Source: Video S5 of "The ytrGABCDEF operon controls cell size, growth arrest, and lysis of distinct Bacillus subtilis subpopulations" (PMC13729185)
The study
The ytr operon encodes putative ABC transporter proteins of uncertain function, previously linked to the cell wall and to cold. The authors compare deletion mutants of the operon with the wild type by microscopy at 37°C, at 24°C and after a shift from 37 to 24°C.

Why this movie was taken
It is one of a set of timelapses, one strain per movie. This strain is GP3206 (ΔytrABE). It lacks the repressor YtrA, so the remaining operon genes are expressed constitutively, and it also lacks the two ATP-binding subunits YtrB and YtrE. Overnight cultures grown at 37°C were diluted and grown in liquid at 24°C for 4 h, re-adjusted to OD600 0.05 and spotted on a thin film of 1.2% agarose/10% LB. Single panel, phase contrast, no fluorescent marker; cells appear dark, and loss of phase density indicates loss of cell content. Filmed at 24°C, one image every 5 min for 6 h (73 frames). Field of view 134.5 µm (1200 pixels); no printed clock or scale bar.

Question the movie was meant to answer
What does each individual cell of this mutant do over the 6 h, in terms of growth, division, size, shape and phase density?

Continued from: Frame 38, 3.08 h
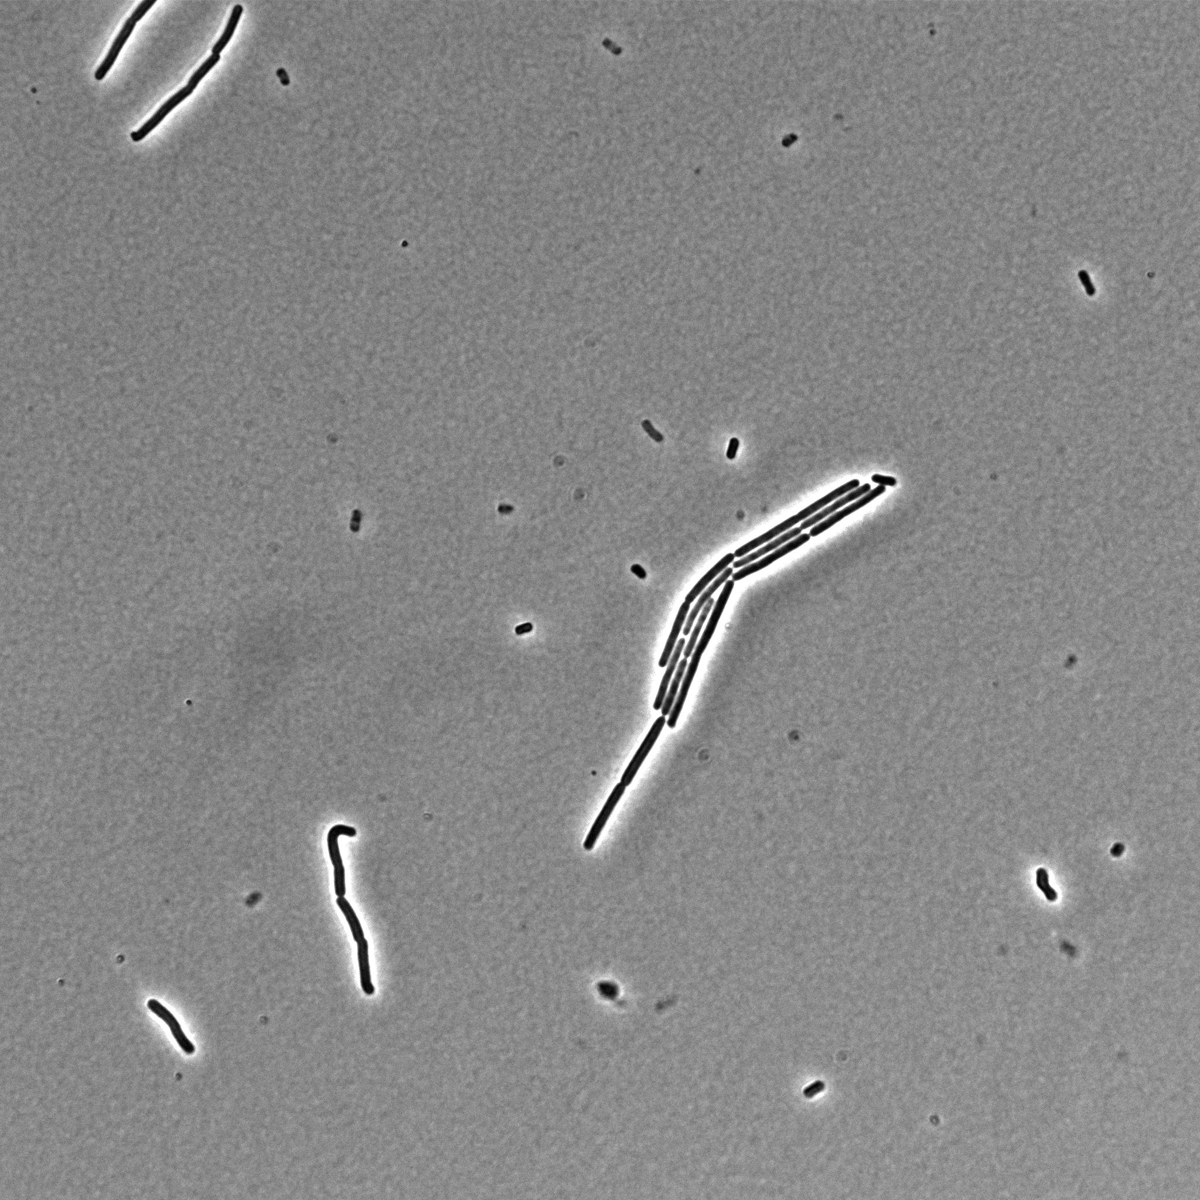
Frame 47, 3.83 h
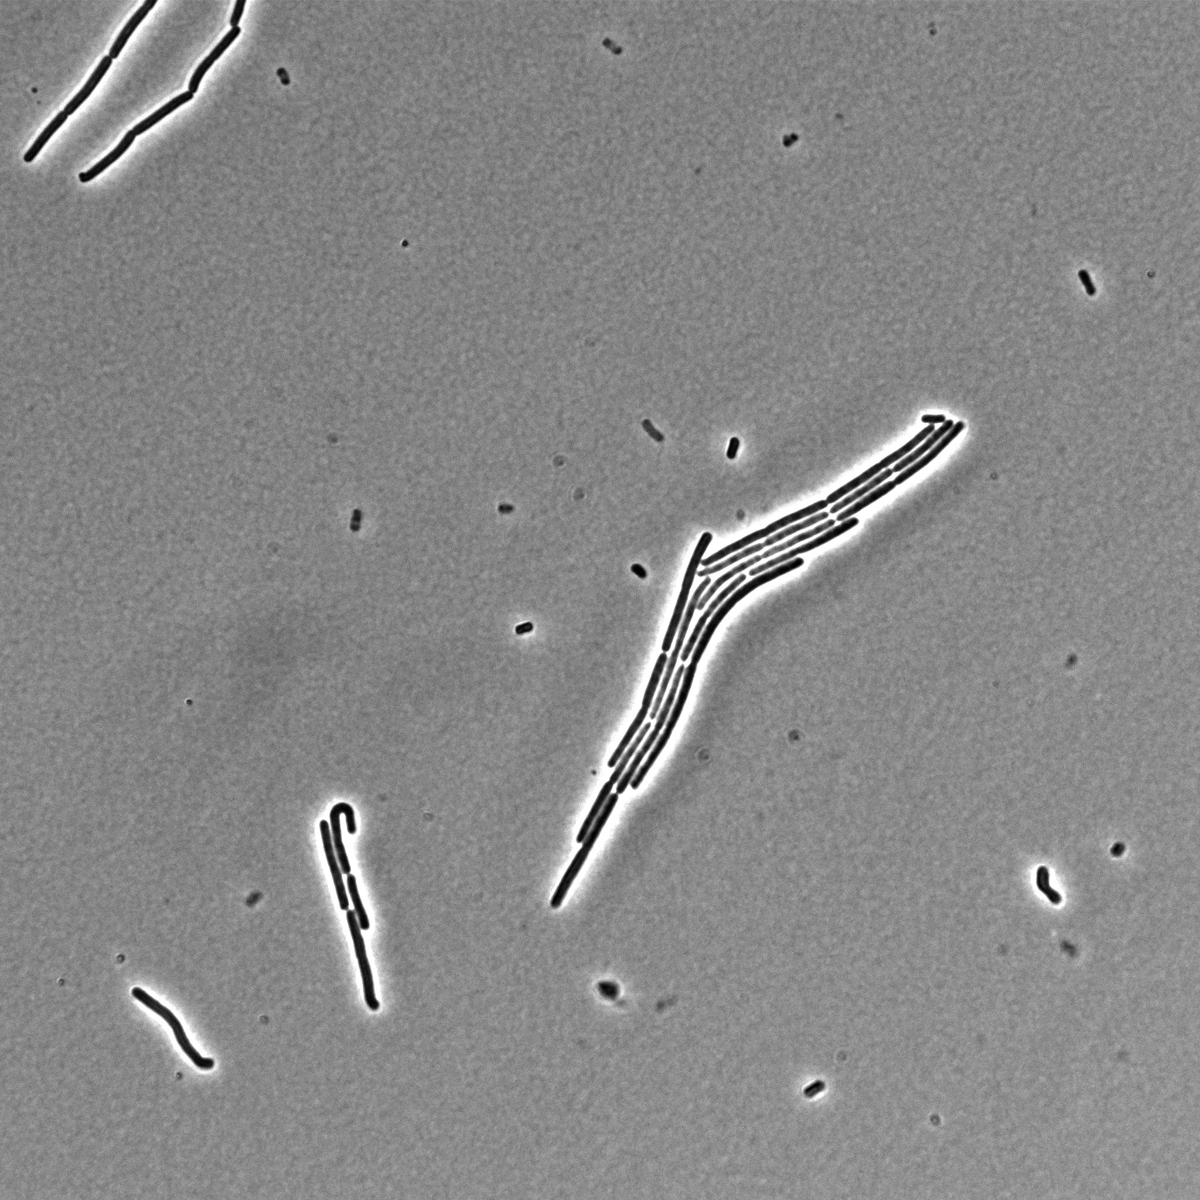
The growing cells keep turning fast elongation into separated daughters. The main lineage rises from about 127 to roughly 230–240 µm of total cell length, doubling in about 50–55 min, though crowding makes this approximate. The terminal segments part and overlap side by side. At the bend, cell files slide past one another; one cell curves smoothly and another's pole protrudes, probably because elongating cells push against neighbours and agarose. Width and density hold, so their envelopes withstand this bending.

The hooked chain grows from about 21 to 38 µm. Its middle junction breaks around 3.50 h and the freed cell slides alongside its sister, confirming the predicted septum. The hook tightens without visible lysis. The late-waking rod lengthens from about 8 to 12 µm, doubling in about 65 min, without clear division. The bent rod on the right grows by about a fifth, to nearly twice its starting size, still much more slowly than the others.

The dormant rod at the lineage's upper tip is carried about 9 µm by growing neighbours, yet stays short and dense. The short rod beside the upper-left chains fades a little further; most other non-growers are unchanged.

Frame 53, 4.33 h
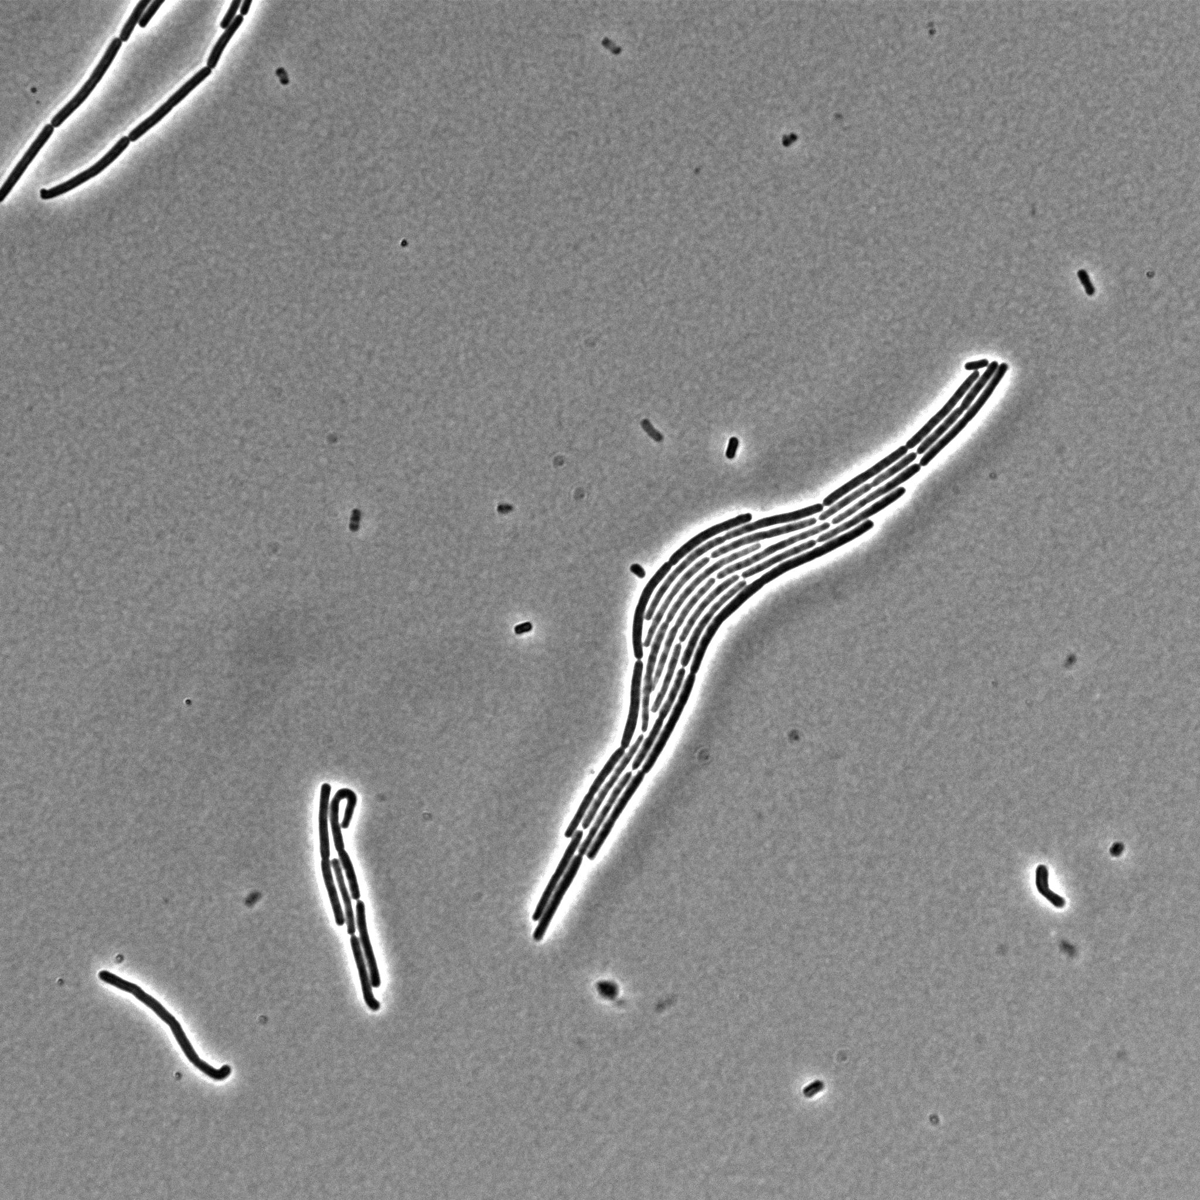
The growing lineage now puts more of its elongation into buckling and stacking than into reaching outward. The distance between its tips grows only from about 71 to 83 µm, while total cell length rises to very roughly 350 µm. At the bend, the pole that protruded at 3.83 h curves over and lies against the adjoining file by 4.08 h. The arc then bows outward with more files, probably because cells elongating against agarose friction are compressed end to end. They bend smoothly at steady width, without visible lysis.

The hooked chain grows from about 38 to 57 µm, and another junction yields, leaving daughters side by side. The late-waking rod reaches about 18 µm, doubling in about 50 min, so it has caught up; one end starts to hook, and division is still not clear. In the upper left, the descendants of the second isolated grower and a chain that entered from outside the field also elongate and separate.

The bent rod lengthens by nearly a fifth, doubling in about two hours, so its outgrowth continues. Other dormant rods stay short, including the one carried another 8 µm at the lineage's tip and one the bulge has just reached.

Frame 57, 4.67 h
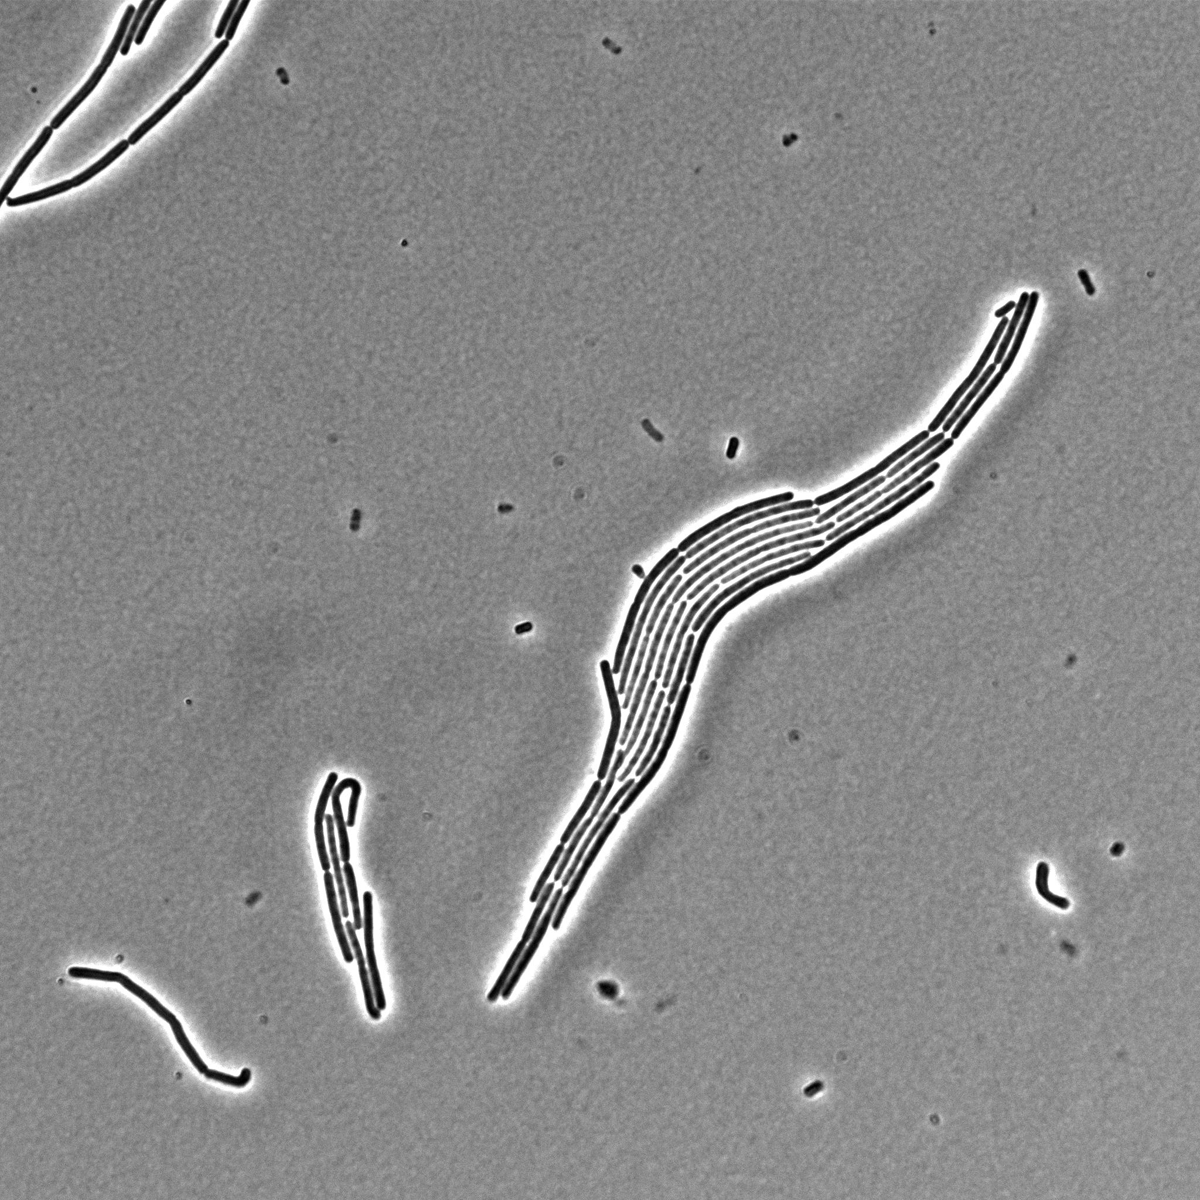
The main lineage now relieves its compression by sliding and partly straightening. The arc opens and its tips move from about 83 to 99 µm apart, so outward extension has sped up since the last interval and the stronger bias toward buckling was temporary. Cells elongating in the files probably push the ends over the agarose. On the outer flank, a stretched junction gives way between 4.58 and 4.67 h: the lower cell's pole swings outward while its former partner slides inside it. That cell's sharp mid-cell kink is probably a weakening septum.

The hooked chain parts at another junction by 4.50 h, and the freed sister then slides past to overlap. The late-waking rod grows from about 18 to 25 µm, still doubling in under 50 min; its smooth bends sharpen into corners, the first hint of septa, without separation.

The growing cells keep their width and none visibly lyses. The bent rod gains about a sixth in 20 min, so its doubling time has shortened to about 90 min and its growth is accelerating. The tip's dormant rod is carried another 7 µm and rotated without growing.

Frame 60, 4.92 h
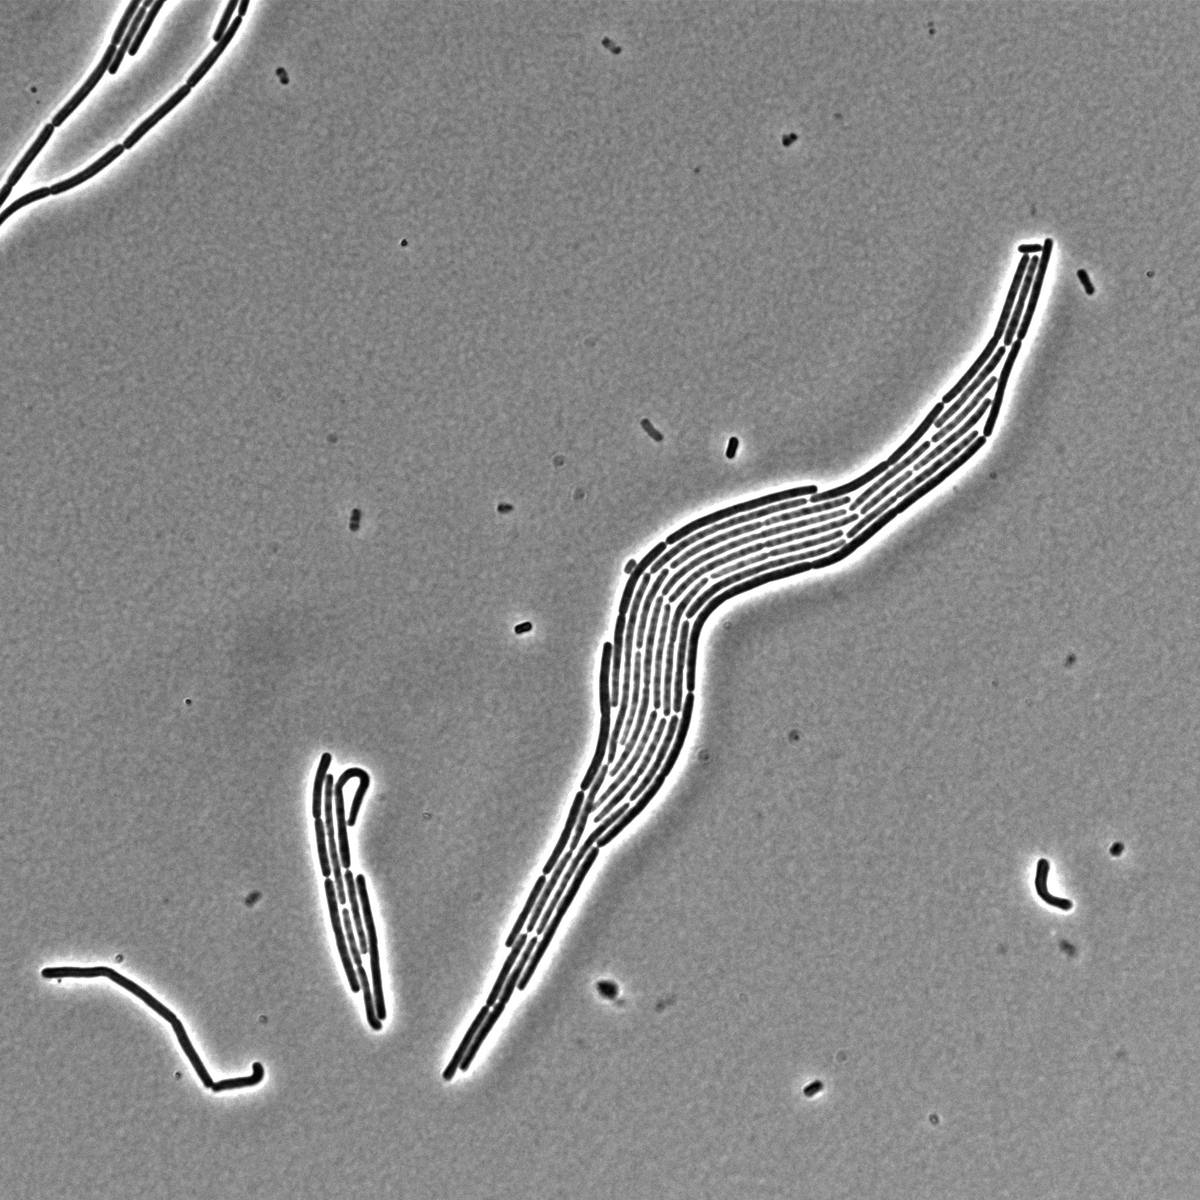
The main lineage's growth now mostly goes into extension: its tips move from about 99 to 115 µm apart, 10 µm at the lower end and 6 µm at the upper. Near the upper shoulder, compression folds an outer junction into a sharp corner by 4.83 h. It appears to give way by 4.92 h: the inner partner tucks behind the outer cell as the flanking file advances to the corner. Growth is probably again breaking a septum already thinned by autolysins.

On the opposite flank, the pole that swung out is folded flush and its kink largely straightens without clear separation, so that kink may have been mostly bending rather than a weakening septum.

The late-waking rod grows from about 25 to 31 µm, still doubling in under 50 min. Its sharper corner near the hook favours a septum there, though the chain remains joined.

Growing cells keep their width without visible lysis. The dormant rod pushed by the bend looks paler, but halo overlap or tilt could explain that; the tip's dormant rod is turned crosswise without growing.

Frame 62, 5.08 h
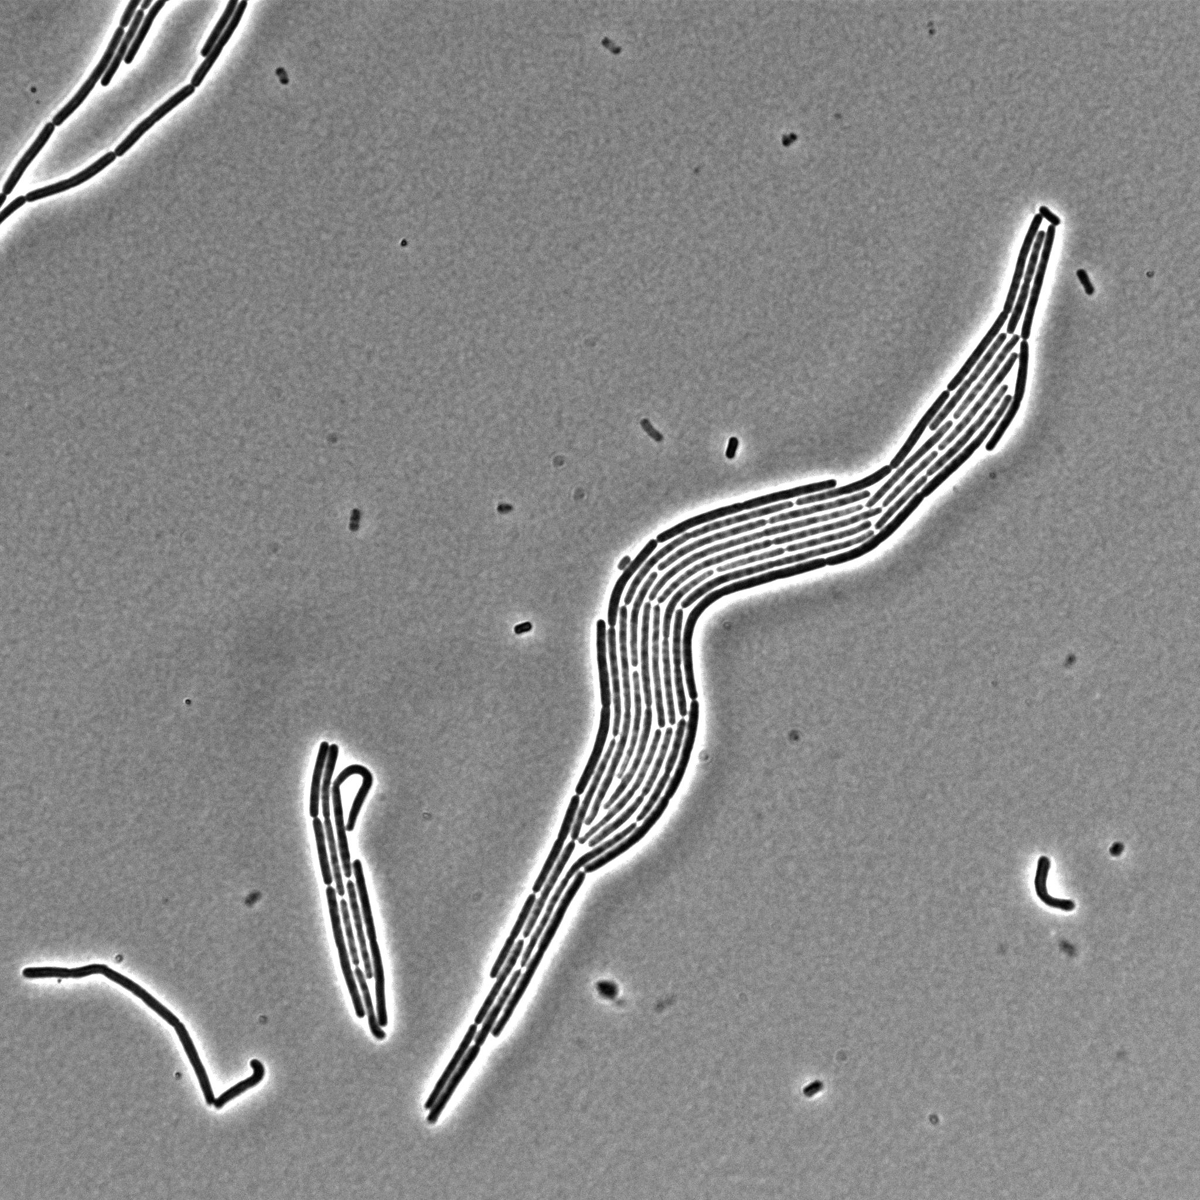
The main lineage completes the separation suspected near its upper shoulder and uses it to relieve compression. By 5.00 h the outer cell has a free pole beyond the old corner. By 5.08 h that pole lies outside the neighbouring file, which has advanced several micrometres beneath it while the outer cell bows over it. This confirms that the junction had given way. Autolysins probably weakened the septum, but growth seems to supply the sliding force.

Extension continues, with the tips moving from about 115 to 123 µm apart, again mostly at the lower end. In the hooked group, an inner file slides up level with its neighbour's tip, while the loop persists without lysis.

The late-waking chain lengthens from about 31–32 to 36 µm, consistent with its recent doubling rate. Its corner near the hook sharpens further, yet the segments remain joined. Growing cells keep their width; the tip's dormant rod is carried and turned again without growing. The rod against the bend stays pale while being pushed, so leakage remains possible but halo overlap is not excluded.

